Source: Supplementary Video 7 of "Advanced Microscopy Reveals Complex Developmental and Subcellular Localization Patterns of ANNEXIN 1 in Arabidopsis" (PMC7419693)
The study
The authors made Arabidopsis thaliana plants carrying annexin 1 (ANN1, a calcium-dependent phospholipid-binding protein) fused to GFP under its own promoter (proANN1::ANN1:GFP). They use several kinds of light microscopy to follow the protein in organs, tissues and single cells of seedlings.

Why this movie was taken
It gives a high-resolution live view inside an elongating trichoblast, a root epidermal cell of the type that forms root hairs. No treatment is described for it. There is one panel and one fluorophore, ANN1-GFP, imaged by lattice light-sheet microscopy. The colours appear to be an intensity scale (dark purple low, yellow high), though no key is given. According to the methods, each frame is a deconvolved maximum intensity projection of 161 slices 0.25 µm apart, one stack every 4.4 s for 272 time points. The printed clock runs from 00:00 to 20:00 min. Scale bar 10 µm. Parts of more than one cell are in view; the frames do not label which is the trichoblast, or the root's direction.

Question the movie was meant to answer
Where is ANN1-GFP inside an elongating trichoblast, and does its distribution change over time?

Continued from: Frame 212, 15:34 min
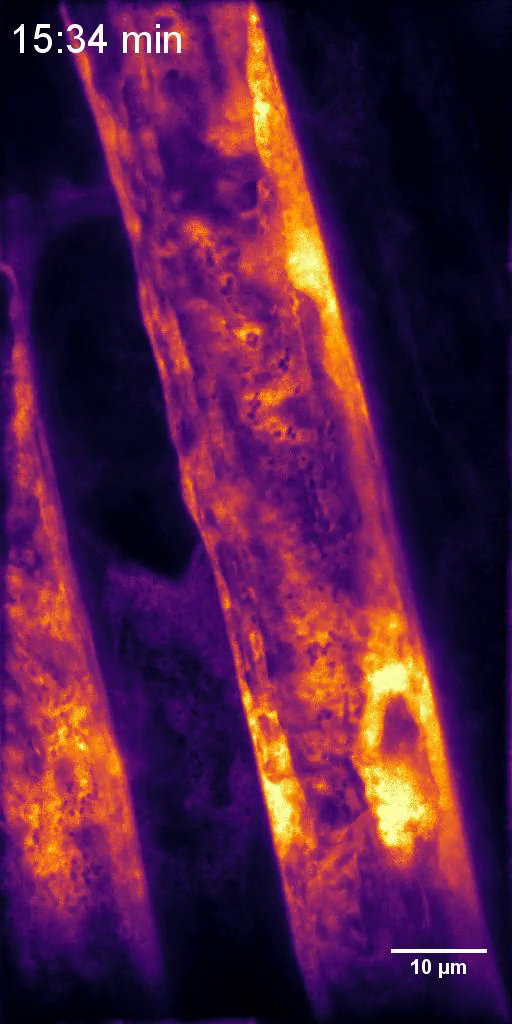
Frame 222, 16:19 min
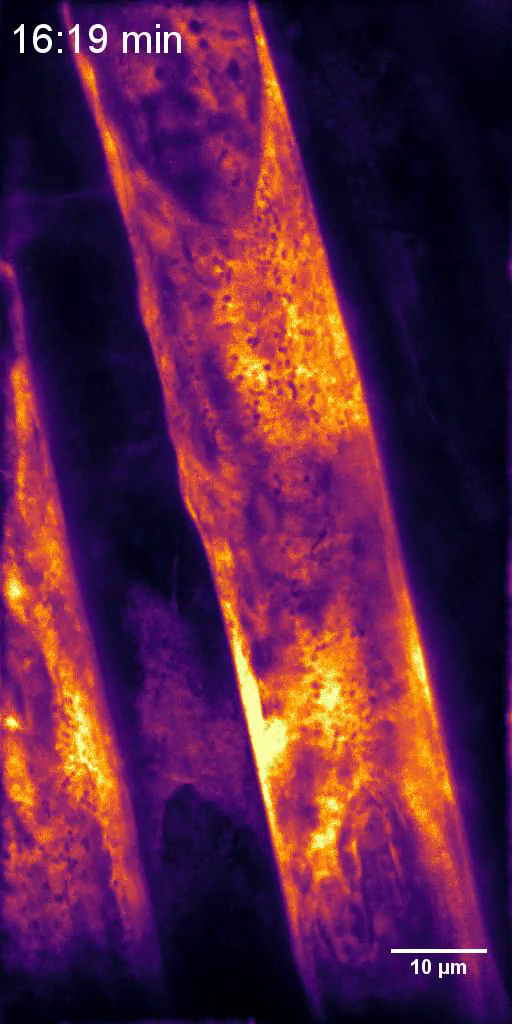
The central cell fills and then empties its new wall pool within about 45 s, so this site, too, holds ANN1-rich cytoplasm only briefly. The dark core in the ring closes by 15:56, as expected if a vacuolar lobe deforms or is squeezed aside, leaving a solid spindle on the wall that thins to a strip by 16:19. The wall stream continues into it: its bright packet travels some 50 µm from the upper cell at about 1.2 µm/s, dimming through mid-cell, and reaches the spindle's upper end by about 16:05. The site therefore passes cytoplasm on even as it is supplied. As it drains, the organelle-studded patch in mid-cell brightens and the flank wall packs ANN1 into a dense node, so cytoplasm probably crosses the cell, though no distinct stream is seen carrying it.

Behind the packet, a second wave spreads inward in the upper cell. By 16:19 it is a broad pool peppered with dark organelles. Its sharp lower edge falls where signal on this side weakens throughout, so it does not mark where the flow stops. ANN1 lines the upper lobe's end by 15:56, and its rim is crisp at 16:19: the earlier blurring was probably cytoplasm passing over an intact lobe.

The neighbouring cell gathers an oblique organelle-rich strand.

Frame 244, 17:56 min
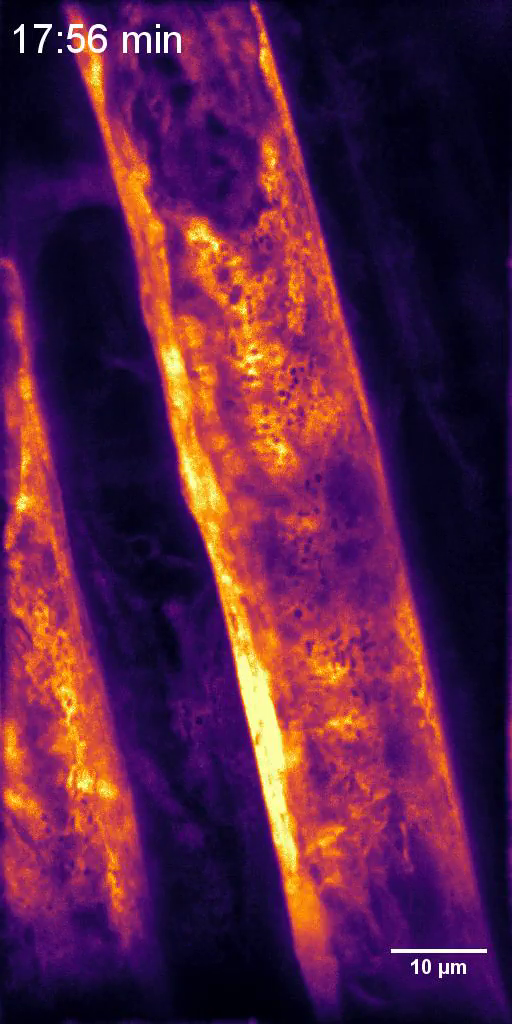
The central cell shifts ANN1-rich cytoplasm from the wall opposite the flank pocket toward the flank side, again as expected if streaming switches routes. The broad upper pool leaves that wall by 16:36, then tightens into a dense oblique column by 17:07. Dark organelles persist in a lane beside the column where ANN1 has faded, so the cytosol probably thins there without carrying every organelle away.

A node with a concave upper edge passes through mid-cell at 16:50, probably against a vacuolar lobe, and spreads out by 17:07. It travels from the lower flank region toward the upper cell at about 0.3 µm/s, so it leaves the flank pool rather than feeding it. The flank pool then swells at 17:25, lengthens along its wall by 17:38 and narrows by 17:56. Farther up, this wall thickens from 17:38, making a nearly continuous ANN1-rich channel by 17:56, as the upper column breaks into patches. Signal on the flank side moves mainly toward the upper cell, so the channel is probably filled from below: the flank wall now flows opposite to its direction at about 08:00. Calcium-dependent binding could add signal.

The dim cell's cytoplasmic patch thins to faint strands, so it streams too.

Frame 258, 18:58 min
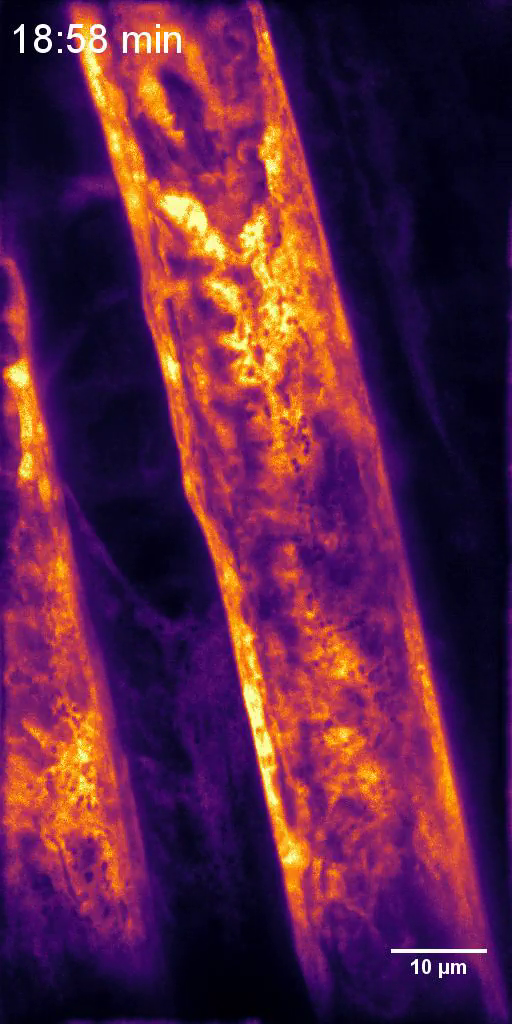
The central cell drives ANN1-rich cytoplasm up its flank-side channel and rebuilds the favoured upper pool, this time wrapping the tip of the dark, probably vacuolar lobe. A second dense ANN1-rich mass on the flank wall beside the lobe slides farther up the wall from 18:00 to 18:09, at nearly 1 µm/s, and is gone by 18:27. Lower down, a packet leaves the flank pool and climbs the same wall at about 1 µm/s: it can be followed for nearly 50 µm, from 18:09 until it nears the lobe by 18:58. Both move the same way, so the packet comes from the pool and not from the mass beside the lobe. The pool shrinks to thin strands by 18:36.

An organelle-studded wedge grows between the lobe and the opposite wall by 18:36 and merges with cytoplasm below the lobe by 18:49. A thin strand from the flank wall then thickens as the packet arrives, so two dense arms enclose a pointed tip by 18:58. The lobe probably deforms as cytoplasm presses around and over it, though calcium-dependent binding could add signal.

The opposite lower wall gains ANN1, while the neighbouring cell loads a compact node at its narrow end.

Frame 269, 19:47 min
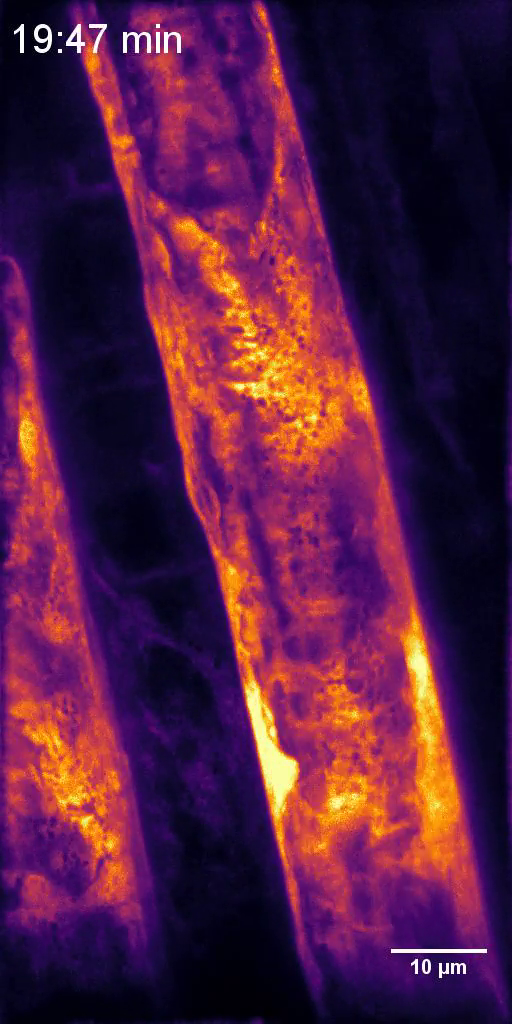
The central cell's flank-wall pool now ejects ANN1-rich cytoplasm and reloads within seconds, as expected for streaming packets rather than slow protein turnover. A dense wedge lies farther along the flank wall by 19:07, and a tongue then bulges about 5 µm inward at 19:20. It is gone by 19:29 while patches brighten nearby, so it probably spread into mid-cell. A ring with a dark core about 2 µm across appears beside the wall, perhaps a small vacuolar lobe wrapped in cytoplasm. By 19:38 only a strip remains, yet a very bright domed node forms by 19:47. The opposite wall broadens and brightens from 19:29, supplied at least partly by a stream that runs down it from the upper cell at about 0.8 µm/s throughout the interval. With the flank wall having just carried cytoplasm up, the cell again appears to circulate; calcium-dependent binding could still contribute.

Farther up, the two arms around the lobe break up by 19:07, a likely source for that stream. ANN1 crosses the lobe's tip at 19:16, then clears to leave a blunter, crisp rim, supporting a deformable lobe. The organelle-studded column persists nearby, thinning somewhat, while the neighbouring cell's cytoplasm gathers into an oblique band.

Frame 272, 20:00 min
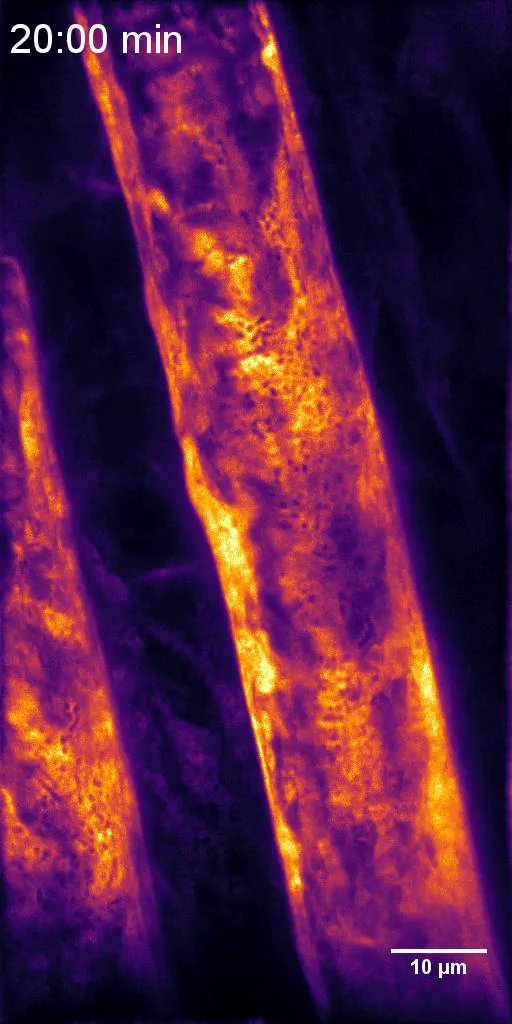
The central cell drives ANN1-rich cytoplasm out of its flank-wall pool and probably along the flank wall toward the upper cell. The domed node flattens into a spindle by 19:51 and by 20:00 leaves only thin strands. Meanwhile a broad mass brightens farther up the wall, its front advancing at about 1 µm/s and covering a small dark-cored loop. A smaller patch forms below the old node, so the packet may have split. The front was already building while the node was dense, so some cytoplasm may come from elsewhere.

In mid-cell, a bright patch spreads within seconds, and an organelle-studded column lengthens. The upper pool thins but stays near its favoured site, while the neighbouring cell's band loosens into an organelle-rich mesh.

Over 20 minutes, the ANN1-GFP pools form and dissolve again and again, which fits mainly cytosolic protein carried by streaming; a membrane-bound fraction or calcium-dependent binding remains untested. One change lasts: the looped meshwork that began in the flank pocket now lies at the far lower end of the imaged cell, well away from its starting place.

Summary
In an elongating root epidermal cell, the vacuole probably fills most of the volume and the cytoplasm forms a thin, moving layer around it. ANN1-GFP marks this layer, which reorganises within seconds to minutes, probably by actin-myosin streaming (actin is unlabelled). Packets and fronts travel along the walls at about 0.6–1.2 µm/s, within the 0.6–1.5 µm/s mean velocities of organelles and a cytosol flow tracer in tobacco-relative leaves (Nicotiana benthamiana; PMC4591342). The upper cell pools, disperses and rebuilds ANN1-rich cytoplasm near one favoured site beside a dark, probably vacuolar lobe (07:09, 08:51, 10:51, 13:35). The flow looks like a circulation that changes direction: around 08:00 cytoplasm runs down the flank wall and toward the upper cell on the other side; from about 15:00 it runs down the opposite wall, loading a pool there by 15:34 that empties by 16:19; and by 18:09–18:58 it climbs the flank wall. More slowly, the looped meshwork in the flank pocket migrates as one body: about 8 µm toward the upper cell by 04:30, then, from about 08:30 to 15:30, roughly 25 µm the other way. The neighbouring bright cell pools ANN1 on its own schedule.

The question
The movie answers this partly. ANN1-GFP lies mostly in the cytoplasm: along the walls, in strands and in dense pools, leaving many organelles and probable vacuolar lobes dark (00:00, 05:27, 16:19). Its distribution changes clearly and continuously. Pools form and dissolve reversibly (compare 05:27, 12:24, 16:19 and 20:00), but the ANN1-outlined meshwork is lastingly displaced (compare 00:00, 07:09 and 15:08). The organelle-studded pools fit cytosolic protein carried by streaming. The movie cannot separate plasma membrane from cortical cytosol, because depth is projected, and it has no membrane or calcium marker, so calcium-dependent binding remains untested. Signal in part of mid-cell is weak throughout, so streams seem to vanish there while continuing. The trichoblast is not labelled, and elongation itself was not measured.

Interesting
1. The flank meshwork, a rounded body of looped strands some 12–17 µm across, travels along the cell at a few µm per minute, more than ten times slower than the streaming around it (00:00, 07:09, 12:24, 15:08). A nucleus in a basket of cytoplasm is a good candidate: in Arabidopsis hair-cell precursors the nucleus shifts to the inner side of the cell and later migrates to the hair initiation site (PMC13596882). I am confident of the movement, not of the identity; a knot of vacuolar folds could also move. Nuclear, tonoplast and actin markers would test it, along with actin or myosin inhibition.

2. Dark organelles, some rod-shaped, remain in lanes where ANN1 has faded (10:33, 17:07). Cytosol may thin while some organelles stay tethered, or ANN1 may leave a local binding site. I am moderately sure of the pattern, less so of the cause. Mitochondrial and ER-body markers, with a free cytosolic fluorescent protein and a calcium sensor, would separate these.

3. A dim cell lies between two bright ones throughout, yet its faint cytoplasm also shifts (08:51, 17:56). ANN1 abundance may differ between hair and non-hair files. The difference is clear, but cell identity is a guess, and depth or cytoplasmic volume could contribute. Cell-fate reporters and transverse optical sections, compared with a uniformly expressed cytosolic marker, would test it.

